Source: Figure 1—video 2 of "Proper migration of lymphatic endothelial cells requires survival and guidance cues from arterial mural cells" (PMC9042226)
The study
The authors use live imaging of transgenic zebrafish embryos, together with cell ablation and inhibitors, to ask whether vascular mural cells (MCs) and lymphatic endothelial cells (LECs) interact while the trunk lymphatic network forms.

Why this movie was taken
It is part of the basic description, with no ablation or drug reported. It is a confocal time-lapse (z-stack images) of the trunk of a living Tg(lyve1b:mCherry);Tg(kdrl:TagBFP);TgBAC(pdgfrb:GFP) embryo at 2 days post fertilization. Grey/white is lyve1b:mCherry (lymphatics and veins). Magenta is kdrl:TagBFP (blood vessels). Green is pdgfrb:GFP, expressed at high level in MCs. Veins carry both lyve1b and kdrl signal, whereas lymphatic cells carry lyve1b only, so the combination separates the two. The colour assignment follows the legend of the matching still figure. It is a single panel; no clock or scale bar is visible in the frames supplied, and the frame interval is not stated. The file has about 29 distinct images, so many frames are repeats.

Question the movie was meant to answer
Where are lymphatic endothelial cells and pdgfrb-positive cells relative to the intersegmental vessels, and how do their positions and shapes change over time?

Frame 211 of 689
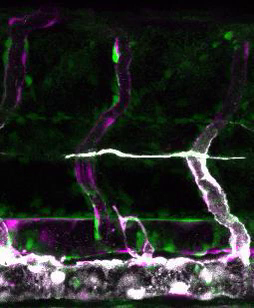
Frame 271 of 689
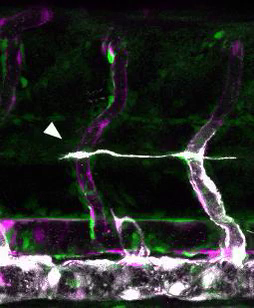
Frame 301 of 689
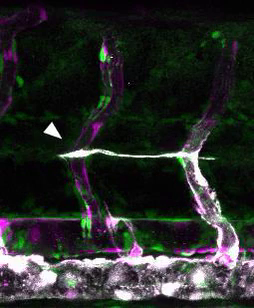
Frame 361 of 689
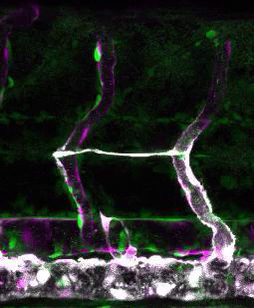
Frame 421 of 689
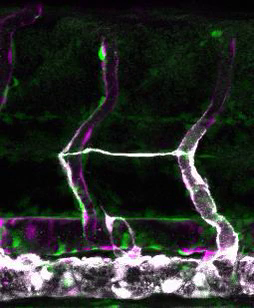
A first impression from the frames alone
The LEC's pause ends as a thin, beaded pdgfrb process becomes visible on the wall it then follows. Seen: the LEC crosses the ISV and stays on the myoseptum from about 211 to 321 with no lasting branch. The root pdgfrb cell gathers at the aorta roof (301-340), and beaded pdgfrb signal then lines the far wall above it (340-378). The LEC's ventral branch appears on this same wall at 340-361 and thickens by 421. Known: arterial ISVs guide LECs and supply chemokine. Inference: arrival of a mural process, rather than the artery itself, may release the pause. The LEC touched the near wall much earlier and ignored it. The reverse order, or a shared cue, is equally possible. This is one vessel, and the order is only as fine as the distinct images allow.

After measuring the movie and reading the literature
Mural signal brightens before lymphatic cell turns
On one artery in one fish, a lymphatic cell pauses and then branches up and down the vessel; the support-cell signal said to arrive and release it was already on that wall before the cell crossed, though it roughly doubled there around the turn, as the paper's own account of emerging support cells would predict.

What cannot be tested comes first. This is one lymphatic cell (LEC) on one artery, in a flattened RGB movie without separate channels or depth. Whether mural signal releases the LEC cannot be decided here.

The LEC grows along the horizontal myoseptum, crosses the artery and stops. Its tip passes the far wall at 211 and lies there without a lasting branch through 301. Matching images to the time-stamped panels gives about 45 minutes per image (inference), so the pause is about 2.3-3 hours. The pause ends in the image that starts at 331, where signal just below the corner jumps from 38 to 179. A dorsal branch starts in the same interval (53 to 115). The mural cell at the root moves up, its lower end going from y 239 at 271 to 227 at 331.

The first reader thought a mural process becomes visible on the far wall during the pause. It is there earlier: green excess is 33-39 at 121, before the LEC crosses, against a background of at most 10. It is not static, though. A control on the near wall shows that the far-wall peak rises from 28-35 (121-211) to 41-50 (241-301) and 55-62 (331-361), while the near wall stays at about 11-21. This counts against my first view that little changes, and partly for the first reader. Beside the corner, the crucial place, green depends on the trace and is hidden by saturation, so arrival of a tip there is undecided.

An ordinary account fits: low-pdgfrb cells lie along these vessels by 48 hours and become mural cells afterwards (review). Brightening in place needs no arriving process. The two-way branching also fits poorly with a ventral trigger alone.

Order could be tested in two of five other movies, and neither shows arrival then release. In video 4 pdgfrb cells already lie under the corner; in video 6 a LEC leaves with no bright mural cell near. Videos 1, 3 and 5 start too late.

The source paper already holds the broad claim. It says LECs leave immediately after mural cells emerge, shows this vessel, counts mural cells on 10 of 13 arteries at departure, and shows that mural ablation impairs migration while LECs still advance after artery ablation. It also suggests a signalling threshold. What is left is fine timing on a single vessel: a far-wall rise beginning after the LEC crosses and two to three images before it branches.

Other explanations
1. A newly arriving ventral process releases the pause (first reader): about 15%. For: the far-wall gain precedes the branch by two to three images and is absent from the near wall; the root cell shifts at release. Against: signal present about seven images earlier; the LEC branches dorsally in the same interval, where green next to the corner is flat at 17-27; 0 of 2 testable other movies show it.
2. A cue from maturing mural cells crosses a threshold: about 40%, compatible with the best explanation. For: the rise before release on both halves; the paper's threshold idea and its ablations. Against: one vessel, correlation only.
3. LEC-intrinsic timing or a purely arterial cue, mural signal a bystander: about 30%. For: video 6 departs without a bright mural cell; 3 of 13 aISVs had none at departure and 3 of 21 LECs did not follow them. Against: mural ablation impairs migration; LECs still advance after artery ablation with mural cells left, which weakens the purely arterial version.
4. Reverse order, LEC contact changes the mural cells: about 15%. For: the far-wall gain (from 241) follows LEC crossing (211). Against: signal precedes crossing. Not excluded.
5. Cells at different depths: not testable in projections; at 4 dpf the paper shows mural cells between artery and LEC.

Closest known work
PMC9042226 (source, opened): same claim in general form, mural emergence precedes and promotes LEC departure along the aISV, shown on this vessel. Left over: the timing within the pause, on one vessel.
PMC8537713 (mural cell review, passages opened): low-pdgfrb sclerotome-derived cells lie along ISVs by 48 hpf and become mural cells after it, which accounts for weak signal that brightens; the passages read do not treat LECs.
PMC8205915 and PMC6397306 (title and abstract only): secondary sprout fate, and a VEGFC model of cells leaving the myoseptum; neither concerns mural cells.
Bussmann 2010, Cha 2012, Ando 2016: known only as cited by the source.

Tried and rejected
Unmixing lyve1b, kdrl and pdgfrb from RGB: grey plus magenta plus green leaves three unknowns with R equal to B. My first claim that corner green does not rise: withdrawn, because it depends on the trace and on saturation. My first claim that the wall signal hardly changes: narrowed after the near-wall control showed a two-fold, far-wall gain. Root cell area after 361: contaminated by a neighbour. Frame 301 as a cell split: movement doubling. Videos 1, 3 and 5 as tests of order: their LECs have branched, or branch, too near the start. Wall positions were traced by hand from a check.

